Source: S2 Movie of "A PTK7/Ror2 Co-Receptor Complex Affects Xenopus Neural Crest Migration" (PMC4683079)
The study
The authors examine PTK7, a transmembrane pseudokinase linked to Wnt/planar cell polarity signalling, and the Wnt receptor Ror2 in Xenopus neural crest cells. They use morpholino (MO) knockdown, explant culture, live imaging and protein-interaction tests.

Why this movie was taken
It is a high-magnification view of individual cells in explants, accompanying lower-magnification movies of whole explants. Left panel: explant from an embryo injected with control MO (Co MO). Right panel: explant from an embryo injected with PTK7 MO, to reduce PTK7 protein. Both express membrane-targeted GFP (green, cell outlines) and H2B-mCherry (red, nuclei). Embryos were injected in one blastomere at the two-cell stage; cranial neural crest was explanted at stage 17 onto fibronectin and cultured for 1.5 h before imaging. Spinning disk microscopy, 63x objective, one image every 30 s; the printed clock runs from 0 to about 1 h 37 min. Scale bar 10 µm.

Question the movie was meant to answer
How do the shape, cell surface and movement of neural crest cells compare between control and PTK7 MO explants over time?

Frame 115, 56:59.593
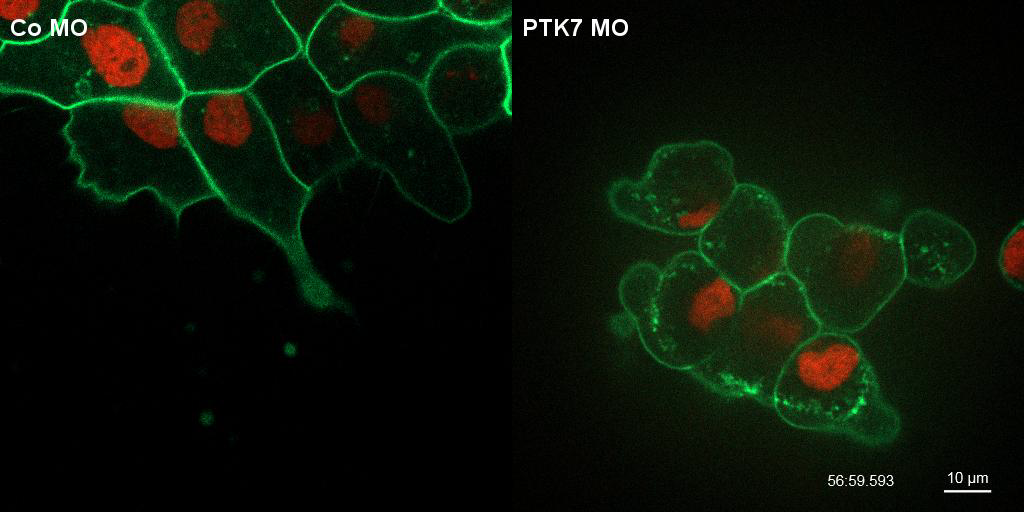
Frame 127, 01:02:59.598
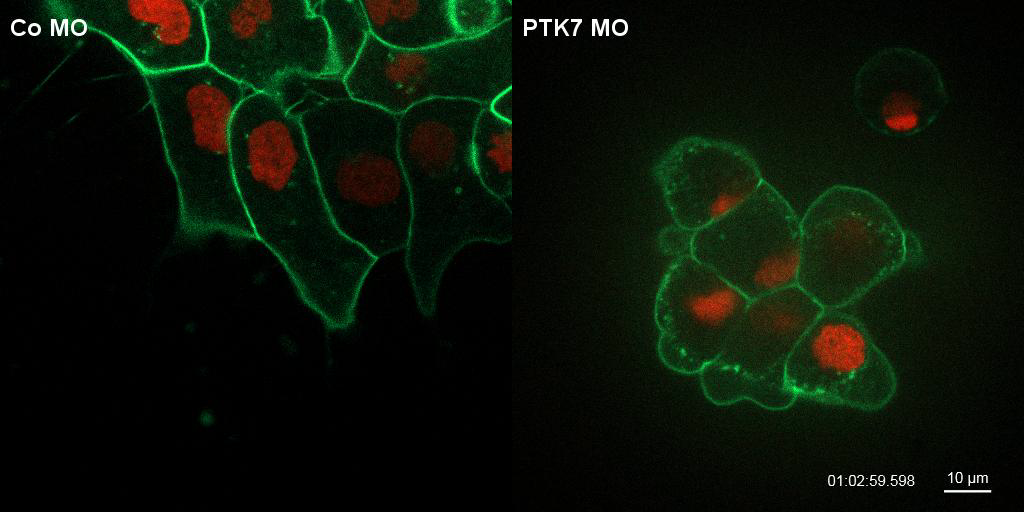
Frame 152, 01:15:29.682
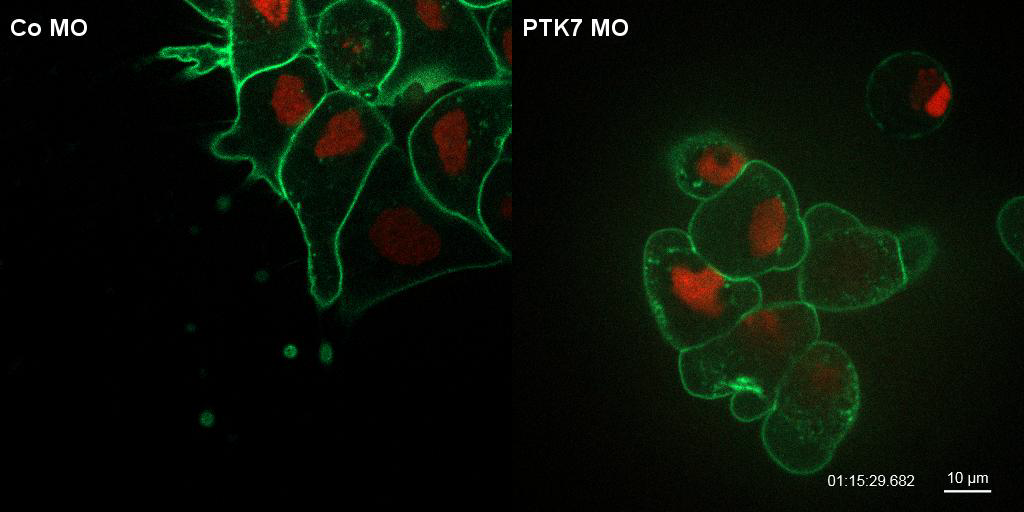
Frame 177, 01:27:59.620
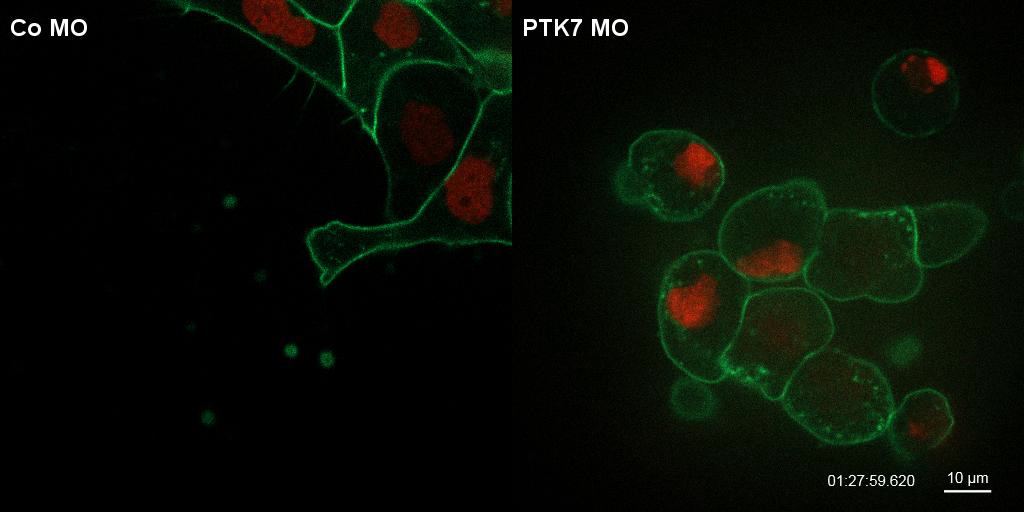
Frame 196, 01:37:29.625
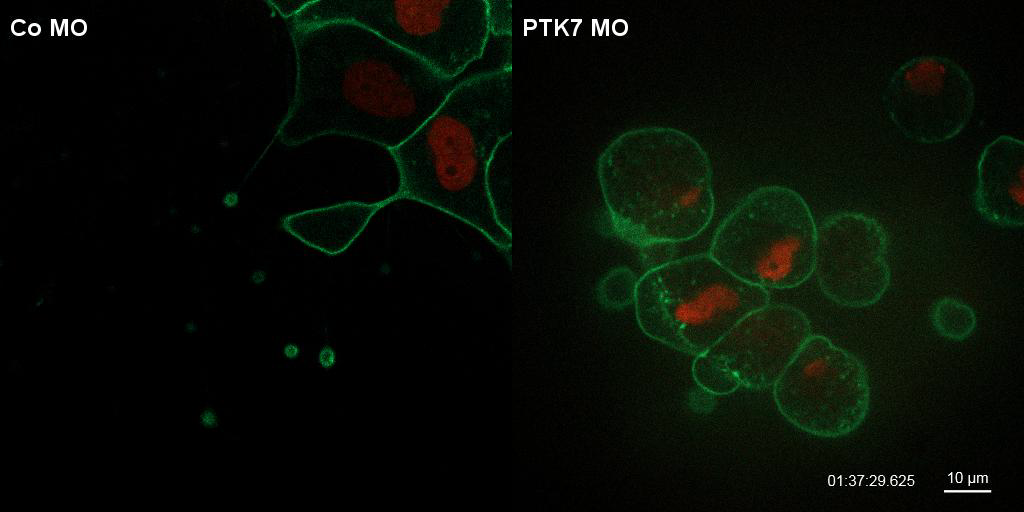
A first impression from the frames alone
The detached cell turns with a repeatable period of about 14 min and dwells once per turn at the same orientation. Seen on the sheets: the H2B cap goes round clockwise as displayed. It passes one side at about 61, 75 and 89 min (frames 123, 151, 179), the side facing the cluster at about 63-64, 78 and 91.5 min (frames 127-129, 157, 184), and the opposite side at about 66.5, 80.5 and 94.5 min (frames 134, 162, 190). The cap lingers facing away from the cluster at about 69.5-72 and 83.5-87 min, and it points that way again at 97.5 min. This revises my notes: the 'fast at first' and 'half its earlier rate' readings probably sampled different phases of one periodic, phase-dependent rotation. Inference: the torque is steady, and something polar (off-centre mass, a tether or sticky patch, local flow) slows one orientation. The cap mostly stays in view, so the axis is probably nearer to perpendicular to the coverslip than expected for rolling along it. That makes chiral cortical flow worth considering beside passive flow.

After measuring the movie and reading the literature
One loose round cell turns, without fixed pause
One round cell floating beside a PTK7-depleted frog neural crest cluster turns clockwise a little over three times in 40 minutes, starting about twice as fast as it continues and with no proven pause at one orientation; what turns it was not tested, and passive fluid motion is the likeliest cause.

The cause of this turning could not be tested: there are no flow beads, no z-stack and no inhibitor, and the count is one cell making 3.2 turns. The test that the finding most needs, a dwell repeated at one full turn, came out against it.

What is seen: a smooth round cell slides in beside the PTK7 MO cluster at frame 117. Its nucleus goes round clockwise as displayed by 1144 degrees in 39.5 minutes, and membrane marks turn at the same median rate, so the whole cell rotates.

It starts at about 50 degrees per minute while gliding right some 15 um, then falls to about 26 when the glide ends. The same sector is crossed at 45-53 degrees per minute on the first pass and 10-30 later, so the first reader's original 'fast at first' was right and its revision wrong. After that, most same-phase returns take 13-15 minutes, with some of 10-13.

The supposed resting sector is slow in 2 of 3 complete passes. One more slow spell falls elsewhere, and the dwell autocorrelation at one turn is near zero. A weak preference remains possible. The axis is mostly perpendicular to the image but tilts and changes.

My best reading, inferred at about 60%, is passive turning in local shear. A second free cell drifts the same way along the same corridor in frames 1-7; its membrane turns clockwise in 6 of 6 best fits, robustly in 5 of 6. The turning cell does not bleb, and its dense chromatin cap is larger at one matched phase on each turn, a dying look that no marker confirms. Against this, spin and drift are not significantly related, spin continues with hardly any drift, and an in-plane neighbour makes no difference to speed. A sticky point or out-of-plane contact could hold or drive the cell. Chiral cortical flow is not excluded but has no positive evidence.

In S3, 0 of 2 usable isolated PTK7 MO cells turn like this, although the same method recovers the turning when the main cell is reduced to S3 quality. Those cells may be stuck down.

The paper shows the cell as an uncommented still in Fig 3D; neither Fig 4, S2 Fig nor the text I read mentions turning. The nearest known result is HL-60 cells rolling in flow with a dwell repeated each turn (PMC5349612). What is left as new is one slowly turning loose cell, which says nothing about PTK7.

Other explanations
1. Sticky patch, tether or off-centre mass slowing one orientation: about 18% as the main feature. For: slow in 2 of 3 passes through one sector; spins almost in place after frame 127. Against: 1 of 3 passes not slow, another slow spell near 175 deg, no autocorrelation at one turn.
2. Contact drag from blebbing cells above or below the plane: about 14%. For: vigorous neighbours; weak drift while spinning. Against: clear gap in plane for most frames; in-plane neighbour presence does not change the speed. z not imaged.
3. Active chiral cortical flow: about 5%. For: persistent sense, axis mostly perpendicular, no link between spin and drift after frame 127. Against: dying look, speed halves when the glide ends, same sense in another drifting cell, 0 of 2 usable isolated S3 cells spin.
4. Artefact of stage, focus or repeated frames: under 2%. Only this cell turns; membrane agrees.
5. Cilia on a contaminating cell: about 1%; no marker (inference).

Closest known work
PMC5349612 (opened), nearest: HL-60 cells rolling on P-selectin in flow; dwell per angle repeats each turn (30 trajectories, autocorrelation peaks at multiples of 2 pi) from sticky patches. Same: whole-cell turning tracked by internal marks, same test. Differs: imposed flow, rolling on a wall; here 1 cell, axis mostly perpendicular to the image, and no peak at one turn. Left as new: only a slow turning of one detached crest cell at about 14 min per turn.
PMC4269833 (opened): myosin-dependent chiral cortical flow in C. elegans zygotes; mentions whole-cell rotation in division. A mechanism not shown here.
PMC2713420 (opened): chromatin condensation in apoptosis; does not make this cap diagnostic.
Not opened, titles and abstracts only: PMC6803361 (rotational cortical flow in compressed embryos), PMC11194556 (ring-driven cell rotation), PMC9576269 (tank-treading in shear).

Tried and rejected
Duplicate frames: none. Cap-only angle: fails when the cap leaves the plane, replaced by nuclear outline plus membrane. Phase-locking by dwell autocorrelation: not supported. Spin against drift: no significant link. Spin against neighbour presence: none, so my idea that neighbours cause the stops is dropped. S3 repeat: 0 of 2 usable cells, with a positive control. Searches on circus movements and spinning detached cells gave no direct match.

